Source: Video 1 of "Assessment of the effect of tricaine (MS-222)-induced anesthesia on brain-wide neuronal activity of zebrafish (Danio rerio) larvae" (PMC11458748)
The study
The authors image calcium across the brain of living 4-day-old zebrafish larvae to test whether and how the anesthetic tricaine (MS-222, 168 mg/L) affects spontaneous neuronal activity, compared with medium-only controls.

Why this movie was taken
It appears to be an example whole-brain recording and its spot analysis. The larva is Tg(elavl3:H2B-GCaMP6s), mitfa-/-, embedded in agarose, dorsal view. White/grey is nuclear GCaMP6s in neurons (brighter when calcium is higher). Orange dots, present in the last frame but not the first, are probably Imaris spots marking nuclei counted as "active" (about 4 µm, above a fixed intensity threshold). Confocal stacks of 35-40 planes were taken every minute. The protocol is 5 min habituation, 5 min baseline, then treatment and 20 min more; if the clock starts with imaging, treatment falls near 10 min. Whether this larva received tricaine or control medium is not stated. The paper's areas are pallium, habenula, tectum, cerebellum and medulla; anterior is probably left. Scale bar 100 µm; clock h:min:s.

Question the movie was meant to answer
Does neuronal calcium signal change during the recording, and if so when and in which brain areas?

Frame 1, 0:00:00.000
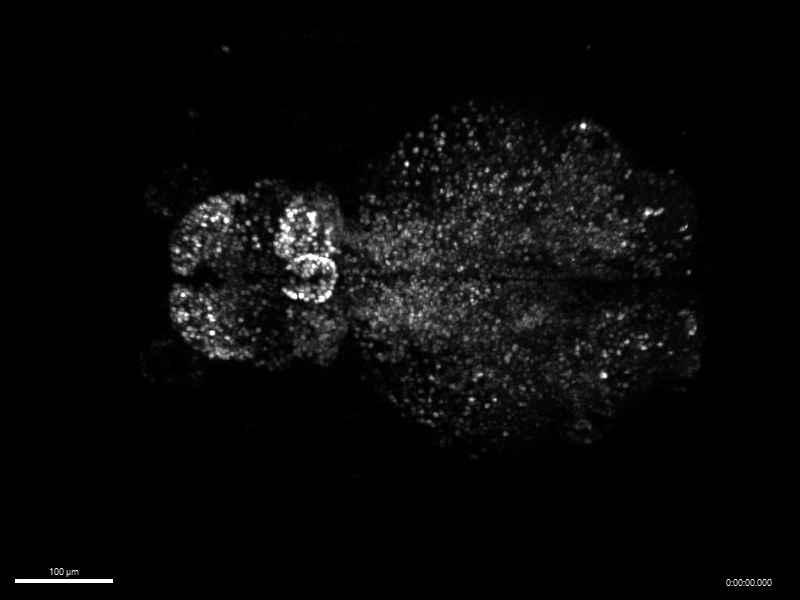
The system is the brain of an intact 4-day-old larva, in which most differentiated neurons carry GCaMP6s on histone H2B. When a neuron fires, voltage-gated channels and synaptic receptors let calcium in, some reaches the nucleus, and the sensor brightens. Nuclear signals are slow, and one stack per minute samples recent activity rather than spikes. Tricaine is known to block voltage-gated sodium channels, so it should lower spontaneous firing, and calcium with it, if this larva receives it. Its treatment is not stated.

At this starting point, within the habituation or baseline period, many neurons already show signal, unevenly by region. The paired pallial lobes at the front contain many bright nuclei. Behind them, one habenula is far brighter than its partner across the midline, and a bright ring of cells between them is probably the pineal organ. The habenular difference could reflect asymmetric activity, but sensor expression or a tilted head could also produce it. The optic tectum is dimmer, with densely packed medial neurons and scattered brighter cells laterally; toward the cerebellum and medulla, only isolated cells stand out. Because one frame cannot separate firing from resting sensor level, this is the reference against which later changes must be judged.

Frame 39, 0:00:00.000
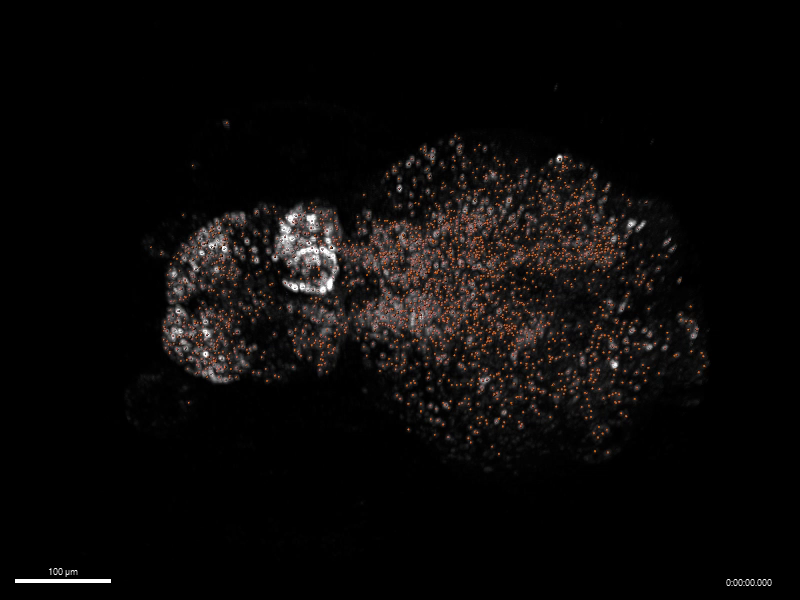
The brain shows no physiological change here: the clock stays at zero, and the same bright neurons persist as the view tilts, so this is apparently one recorded volume shown from different angles. The shifted outlines of the pallium and tectum therefore do not mean the larva moved, and any brightness differences cannot be read as calcium rising or falling.

The added spots probably mark nuclei whose GCaMP6s signal passes the threshold. They fall in every region, most densely in the medial tectum and toward the cerebellum, and include many dim nuclei as well as the faint habenula. "Active" here thus spans a wide range of signal, and a count reflects cell density and sensor level as well as firing. The habenular asymmetry survives the tilt, so viewing angle does not explain it. The bright ring slides over the brighter habenula, so it lies at a different depth, consistent with a pineal organ dorsal to it. No tricaine effect can be judged from this.

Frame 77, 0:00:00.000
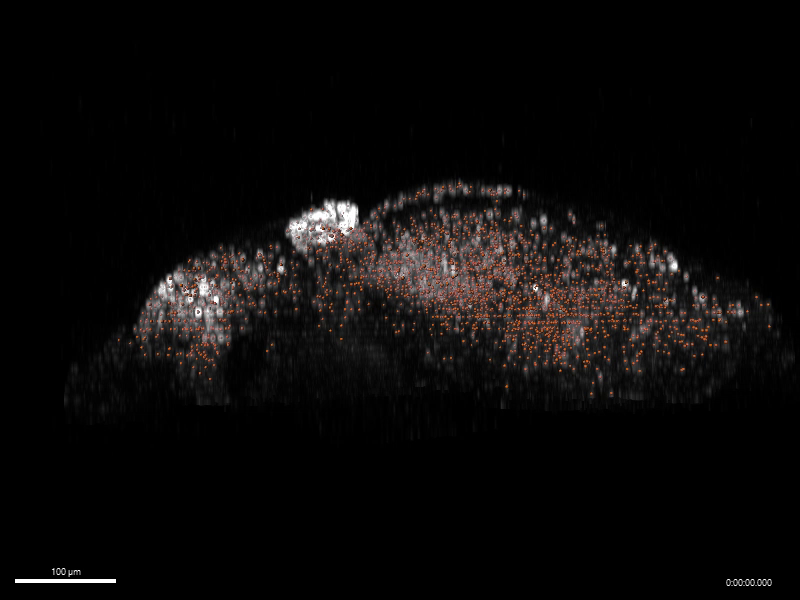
The brain's activity is again unchanged: the clock stays at zero and the same volume turns to a side view, so brightness shifts here are not calcium responses. What it adds is depth. The brightest cells, the habenula with the probable pineal organ, form a compact cap at the dorsal surface, with the upper, posterior part brightest, supporting a pineal organ lying above the habenula.

Over the tectum, a thin row of neurons is separated from the main cell mass by a dark band. This is probably tectal neuropil, where axons and dendrites lack the nuclear sensor, capped by superficial interneurons.

Many spots behind the tectum lie well below the surface, so the density I assigned to medial tectum and cerebellum probably includes deeper tegmental or hindbrain neurons. Ventral brain under the habenula is faint and almost unmarked; light loss with depth could hide active neurons there, so a fixed threshold favours dorsal regions.

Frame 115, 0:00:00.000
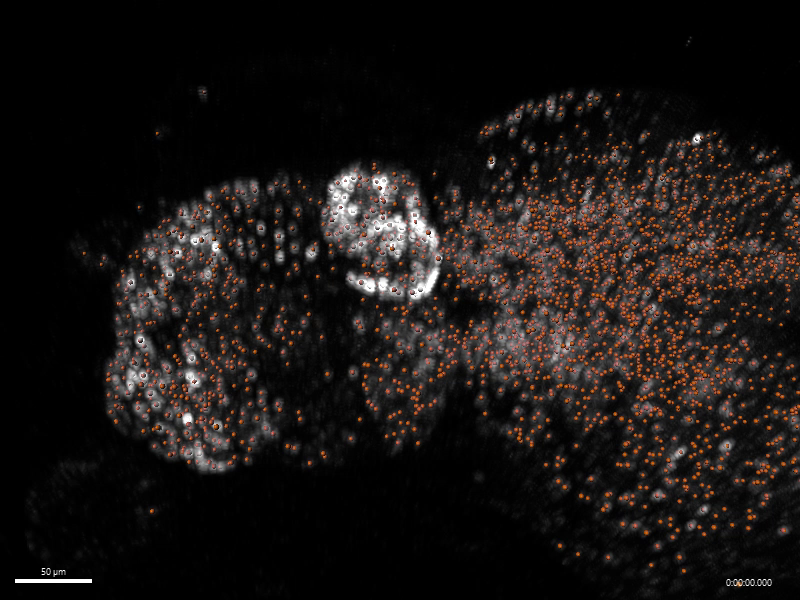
The brain's calcium state is still the one recorded at time zero: the volume turns back from the side view toward an oblique dorsal view and is magnified, so nothing here is a response to treatment.

At this scale the bright habenula resolves into many strongly labelled neurons packed around darker gaps. Habenular neurons are known to surround a nucleus-free neuropil, which could explain the gaps. The especially bright curved row at its midline edge is the ring I called the pineal organ, seen obliquely: as the view turns, the row opens into an arc that separates from the habenula toward the midline. Their overlap in the bright cap was therefore partly a matter of viewing angle, and a pineal organ beside and slightly above the habenula remains the best reading.

The opposite, dim habenula carries many spots. The two sides therefore differ more in signal per cell than in the presence of counted cells, and a threshold count would largely miss that asymmetry. Higher calcium or simply more sensor could cause it, and only later time points can separate these.

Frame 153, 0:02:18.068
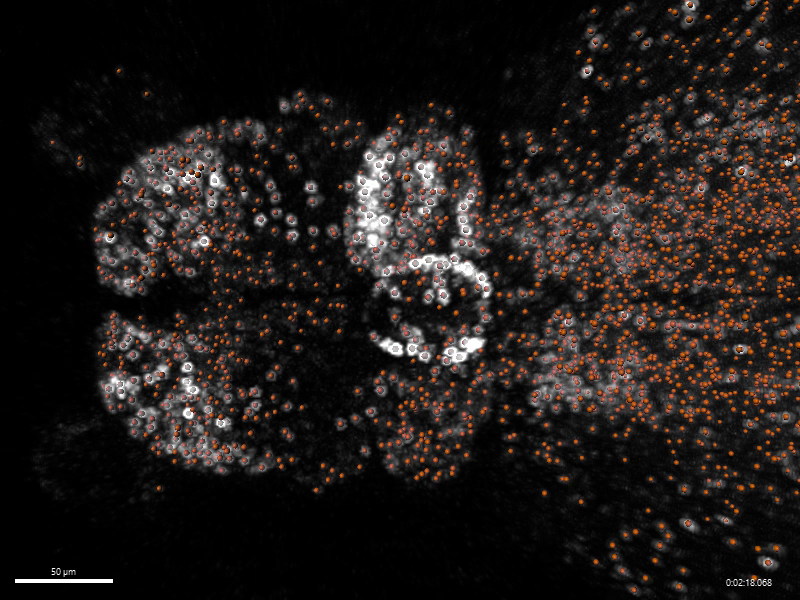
The larva has now passed through just over two minutes, within habituation or baseline if the clock starts with imaging, and its calcium pattern changes modestly without a brain-wide shift. The view is turned back to dorsal while the clock stands at zero, so the reshaping before then is not activity. Two new volumes follow, at one and at two minutes. The pallium as a whole brightens by about a tenth, mostly in the second; the bright habenula gains about as much in the first and then gives part of it back; the other habenula stays dim and the tectum does not follow. A short row of neurons behind the pallial lobe on the dim habenula's side stands out at one minute and is fainter at two. This is the scale of change spontaneous firing could give.

The habenular asymmetry outlasts a single brief transient. Sustained firing could maintain it, but a stable difference in sensor level now seems at least as likely.

The ring stands clear on the midline between the habenulae, as a pineal organ should. Several cells inside it fade at one minute while the ring itself stays intense. Its persistence probably reflects strong sensor expression or tonically high calcium; the fading inside could be lost activity or a small depth change, since the brain also moves about 1 µm sideways at that step.

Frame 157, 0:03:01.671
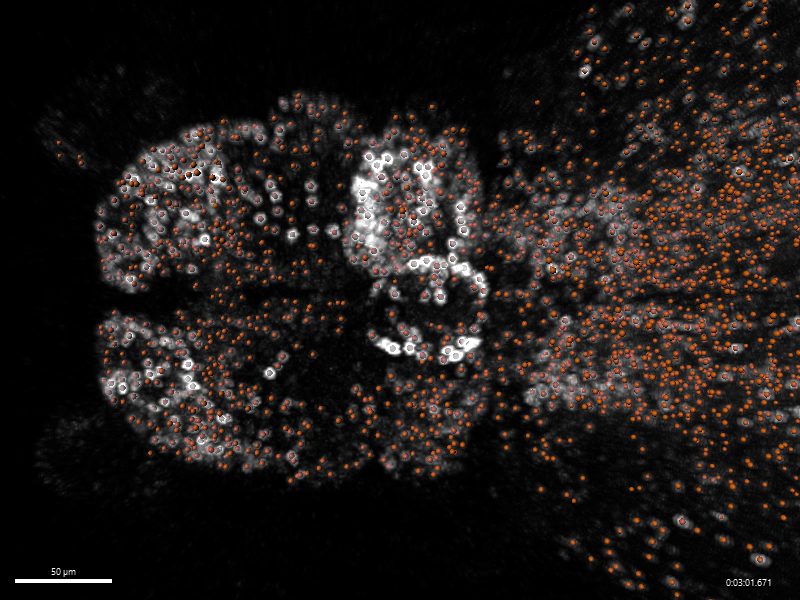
Individual neurons are changing their activity while brain-wide calcium holds steady, as expected of spontaneous firing before treatment, if the clock starts with imaging. Behind one pallial lobe, on the dim habenula's side, a faint neuron becomes one of the brightest in its area, most simply because recent firing let calcium into its nucleus. Nearby, a bright pallial cell fades while its neighbours stay lit. These opposite changes argue against a general shift in excitability. A small focus change could account for some of them, but the brain moves less than half a micrometre sideways, too little to swap one nucleus for another. The pallium as a whole is slightly brighter again, by several percent, mainly toward its rear.

The changes appear together in one step, at three minutes, because each volume is held until the next, so their true onset and speed are unknown.

The habenular asymmetry and bright pineal ring persist. The bright habenula's front margin loses several spots while staying intense and looking more blurred, so these losses probably reflect poorer separation of nuclei, not silenced neurons.

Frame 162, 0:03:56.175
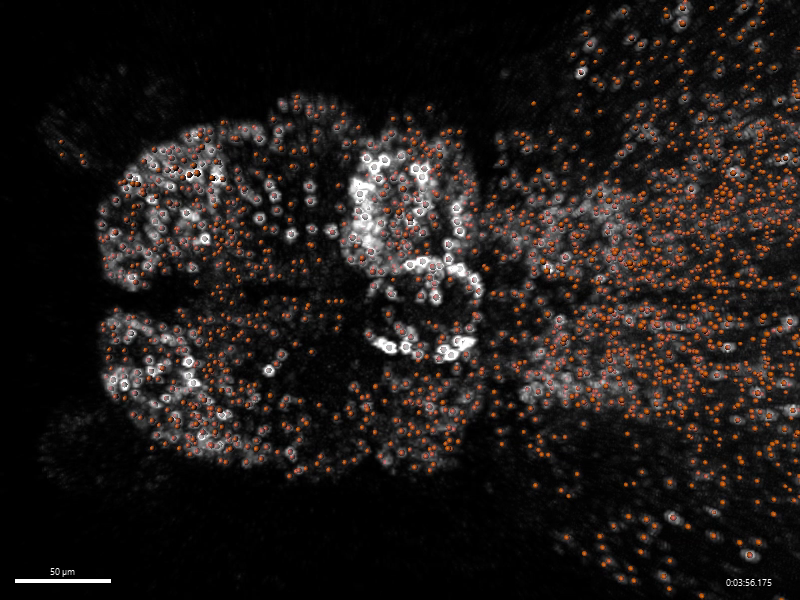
This minute adds no new measurement of the brain: every neuron in the pallium, habenulae, pineal ring and tectum keeps the brightness it took at three minutes, because the display is still holding that volume. The steadiness therefore says nothing about whether activity continued.

That matters most for the neuron behind the pallial lobe on the dim habenula's side, which had just become bright. Nuclear GCaMP6s signals from a brief burst are known to decay within seconds to tens of seconds, so its brightness in the next volume would tell whether it kept firing, but its unchanged brightness here is one sample shown repeatedly. The regions draw together only as the slight zoom-out predicts, with no movement of the larva. The habenular asymmetry and bright pineal ring likewise rest on the same data as before.

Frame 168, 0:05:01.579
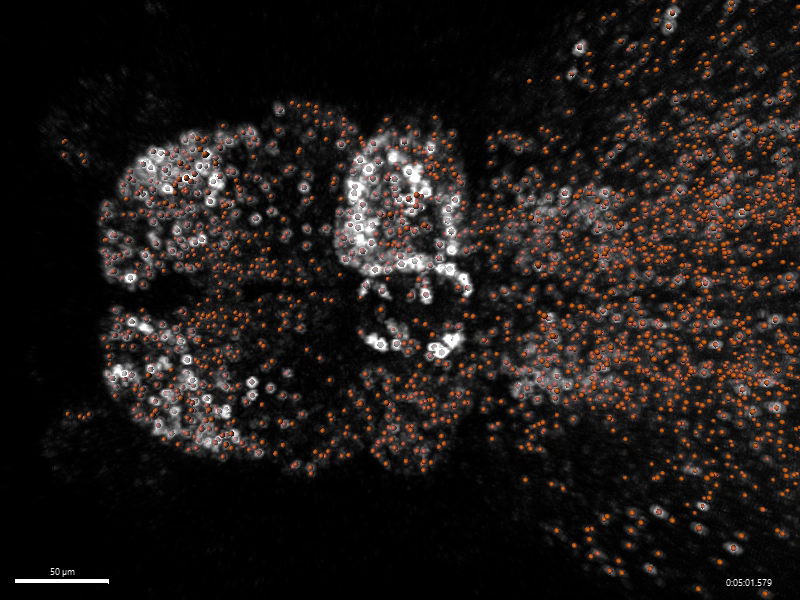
The pallium as a whole gains calcium signal while single neurons switch in both directions, still before treatment if the clock starts with imaging. Two new volumes appear, just after four minutes and at five. In the first, both pallial lobes reach nearly a third more signal than at time zero, the end of a gradual climb, and more of their nuclei are counted; in the second they fall back slightly. The habenulae and tectum do not climb with them, so this looks like rising forebrain activity rather than a display change. The neuron behind the lobe on the dim habenula's side fades in the first volume, probably because it stopped firing and its calcium was pumped out.

At five minutes the whole brain shifts forward by about 1 µm beyond the zoom-out, probably a small movement of the larva. Two neighbouring neurons now stand out behind that same lobe, but they do not match the faded cell's expected position, so they may be newly active cells or cells brought into better view. In the bright habenula the front margin separates into distinct nuclei and regains spots, supporting my earlier reading that their loss came from poor separation rather than silencing. The habenular asymmetry and pineal ring persist.

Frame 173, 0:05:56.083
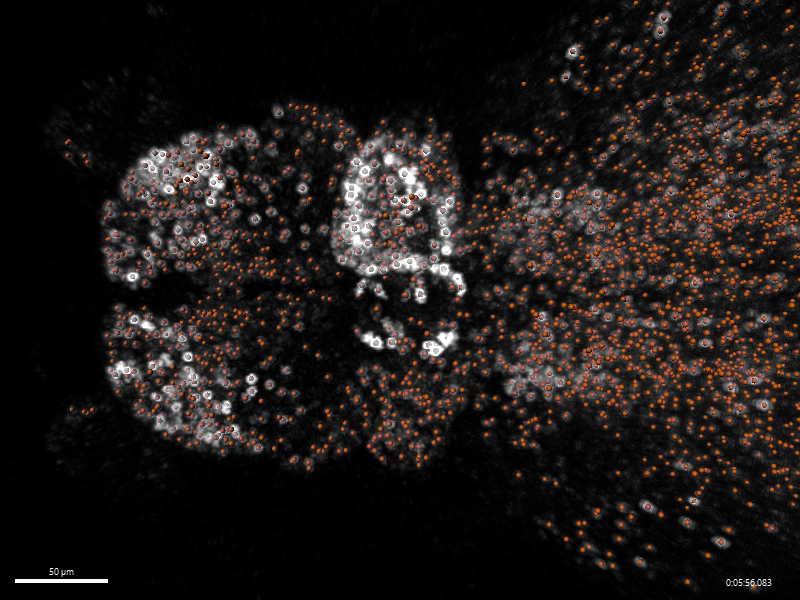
The brain's calcium pattern shows no convincing change over this minute, which would be early baseline if the clock starts with imaging. The pallial lobes, bright habenula, pineal ring and front of the tectum keep the same bright and dim cells, and no group lights up or fades. The whole brain appears to draw together smoothly from all sides as the view zooms out, so this is not the larva moving.

This stillness says little about firing. With one stack per minute, the display is probably still holding the volume that replaced the earlier one at about five minutes. The two neighbouring neurons behind the pallial lobe on the dim habenula's side remain bright, but that may be a single measurement shown repeatedly, so it is not evidence of continued firing. Only the next recorded volume can show whether they are newly active cells that then decay or steadily bright cells brought into view by the five-minute shift.

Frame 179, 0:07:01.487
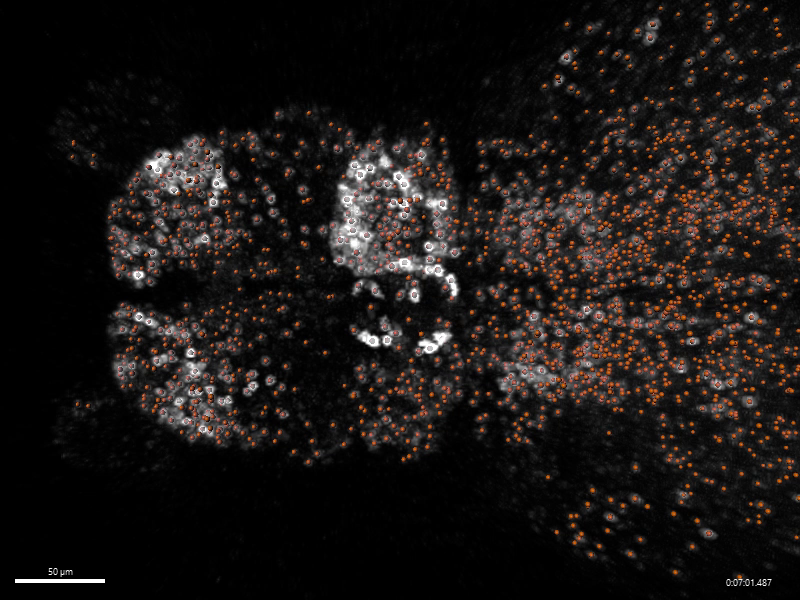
Signal now falls modestly across the visible brain, still before the expected treatment if the clock starts with imaging. Two new volumes appear, soon after the last note and at seven minutes. Over both, the pallium loses nearly a fifth of its signal, undoing most of its climb, the bright habenula about 15%, and the tectum roughly a tenth. At the first step, the two neighbouring neurons behind the pallial lobe on the dim habenula's side lose much of their brightness, which favours their having been transiently active. A neuron at that lobe's rear edge stands out in the first new volume and is dimmer in the second, and a bright cell near the lobe's front also fades. They probably fired less, letting calcium be cleared.

Reduced spontaneous firing could explain the wider dimming, but so could a change of depth or some bleaching. The brain moves back about 1 µm at the first step and hardly at all at the second, when the bright habenula's front margin blurs and loses spots again. The habenular asymmetry and most of the bright pineal ring persist. A fall of this size without any treatment sets the bar for what comes later.

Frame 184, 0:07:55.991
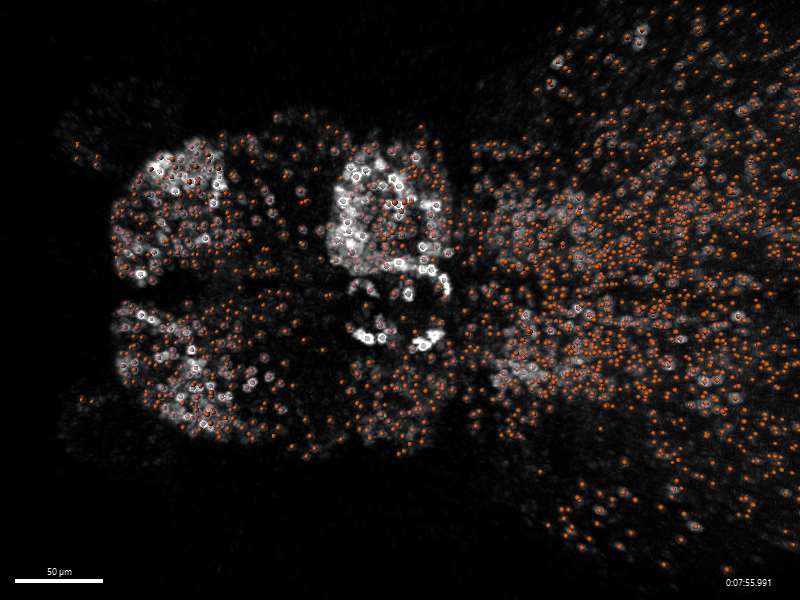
The brain gives no new information on neuronal calcium over this minute, which is probably still baseline if the clock starts with imaging. The same neurons stay bright or dim in the pallial lobes, habenulae, pineal ring and tectum, and they draw together only as far as the slight zoom-out predicts. The display is holding the volume that appeared at seven minutes throughout, so I see neither activity nor movement of the larva.

The dimming I described last time has therefore neither reversed nor spread in any meaningful sense, and its apparent persistence cannot count as lasting quieting. The bright habenula's front margin also stays blurred and poor in spots, which keeps a slight focus change in play as an explanation. The habenular asymmetry is intact. This remains a pre-treatment reference, but one that already contains a modest fall in several regions.

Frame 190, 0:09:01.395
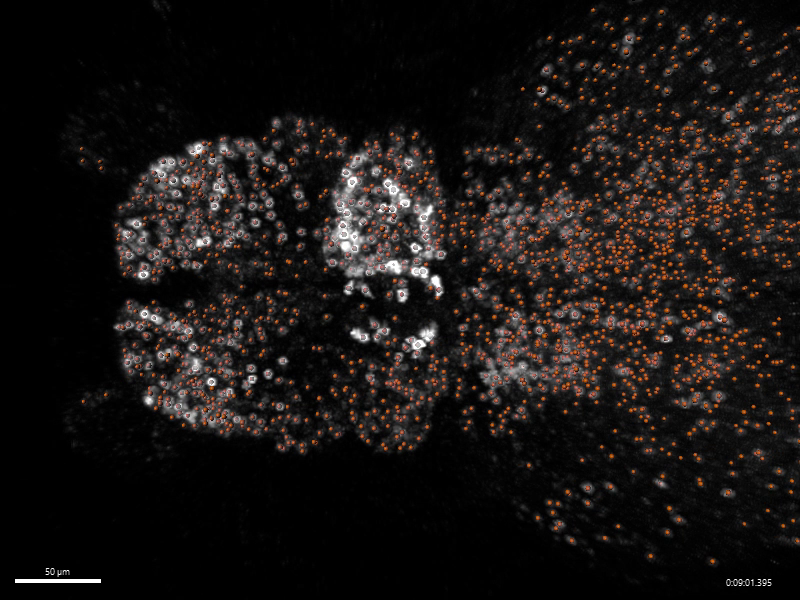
Pallial neurons change in both directions from one volume to the next rather than quieting together, which is still consistent with spontaneous activity before the expected treatment, if the clock starts with imaging. Two new volumes appear, soon after the last note and at nine minutes. In the first, a bright cluster at the outer edge of the pallial lobe on the bright habenula's side loses much of its intensity. In the second, distinct nuclei stand out across that lobe, a bright cell appears at the outer front edge of the other, and the rear of both lobes gains nearly a fifth, so part of the earlier pallial loss is recovered.

The neighbouring neurons behind that other lobe dim and then stand out again. They may have fired again, but this weakens my reading of their earlier fading as the end of one activity episode.

The bright habenula does not recover with the pallium; it becomes patchier and a few percent dimmer. The brain moves less than a micrometre at each step, mostly sideways in the second, so a small focus change may contribute but displacement is a weak explanation. The habenular asymmetry and pineal ring remain, and the tectum changes little.

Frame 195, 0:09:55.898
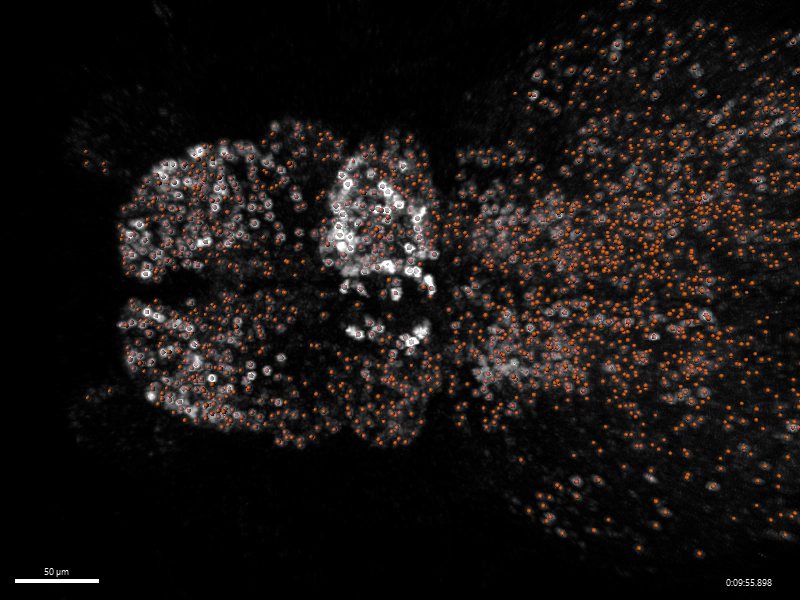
The brain shows no measurable change in neuronal calcium over this interval, the last before treatment is expected near ten minutes if the clock starts with imaging. The same neurons stay bright in both pallial lobes, including the neighbours behind the lobe on the dim habenula's side, and the tectum, bright habenula and pineal ring keep their patterns. All regions draw together smoothly as the view zooms out. The display is still holding the volume that appeared at nine minutes, so this steadiness says nothing about whether those pallial cells kept firing.

The baseline is not flat. Pallial signal has climbed by nearly a third, dropped back and partly recovered, while the bright habenula and tectum have drifted down by roughly 10–20% since their best values. A convincing tricaine effect would have to exceed that variation, involve several regions and persist over successive volumes without a matching shift in position. It need not appear at once, because the drug would have to reach the brain through agarose and tissue.

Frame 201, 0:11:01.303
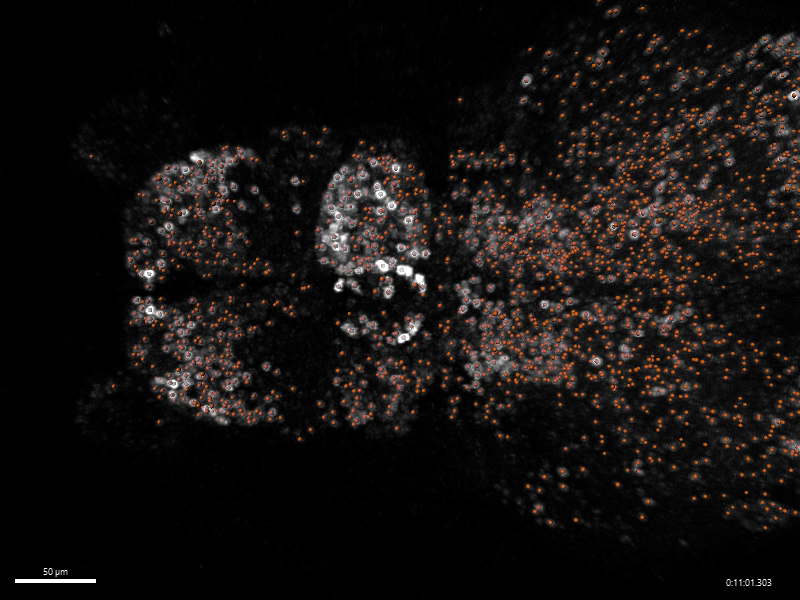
The forebrain loses calcium signal in two steps, just after ten minutes and at eleven, close to the expected treatment if the clock starts with imaging. In the first new volume, neurons in the rear of both pallial lobes fade, including the neighbours behind the lobe on the dim habenula's side, while the bright habenula stays intense. That step only returns the pallium to its earlier baseline lows. In the second, the pallium drops below any baseline volume, to about 70% of its nine-minute signal, many spots vanish between it and the habenulae, and the bright habenula weakens by about a fifth overall.

Reduced firing under tricaine could cause this. But the fall is not brain-wide: the front of the tectum holds its signal. The bright habenula was also already declining before ten minutes, so its loss deepens an existing trend. Movement explains little, since the brain shifts by well under 1 µm at each step; the apparent narrowing of the pallium runs on smoothly with the receding viewpoint and is not the larva tilting. A change in depth cannot be excluded from one projected view. The brightest pineal cells stay intense. Persistence in later volumes would favour lasting quieting, though not by itself drug action.

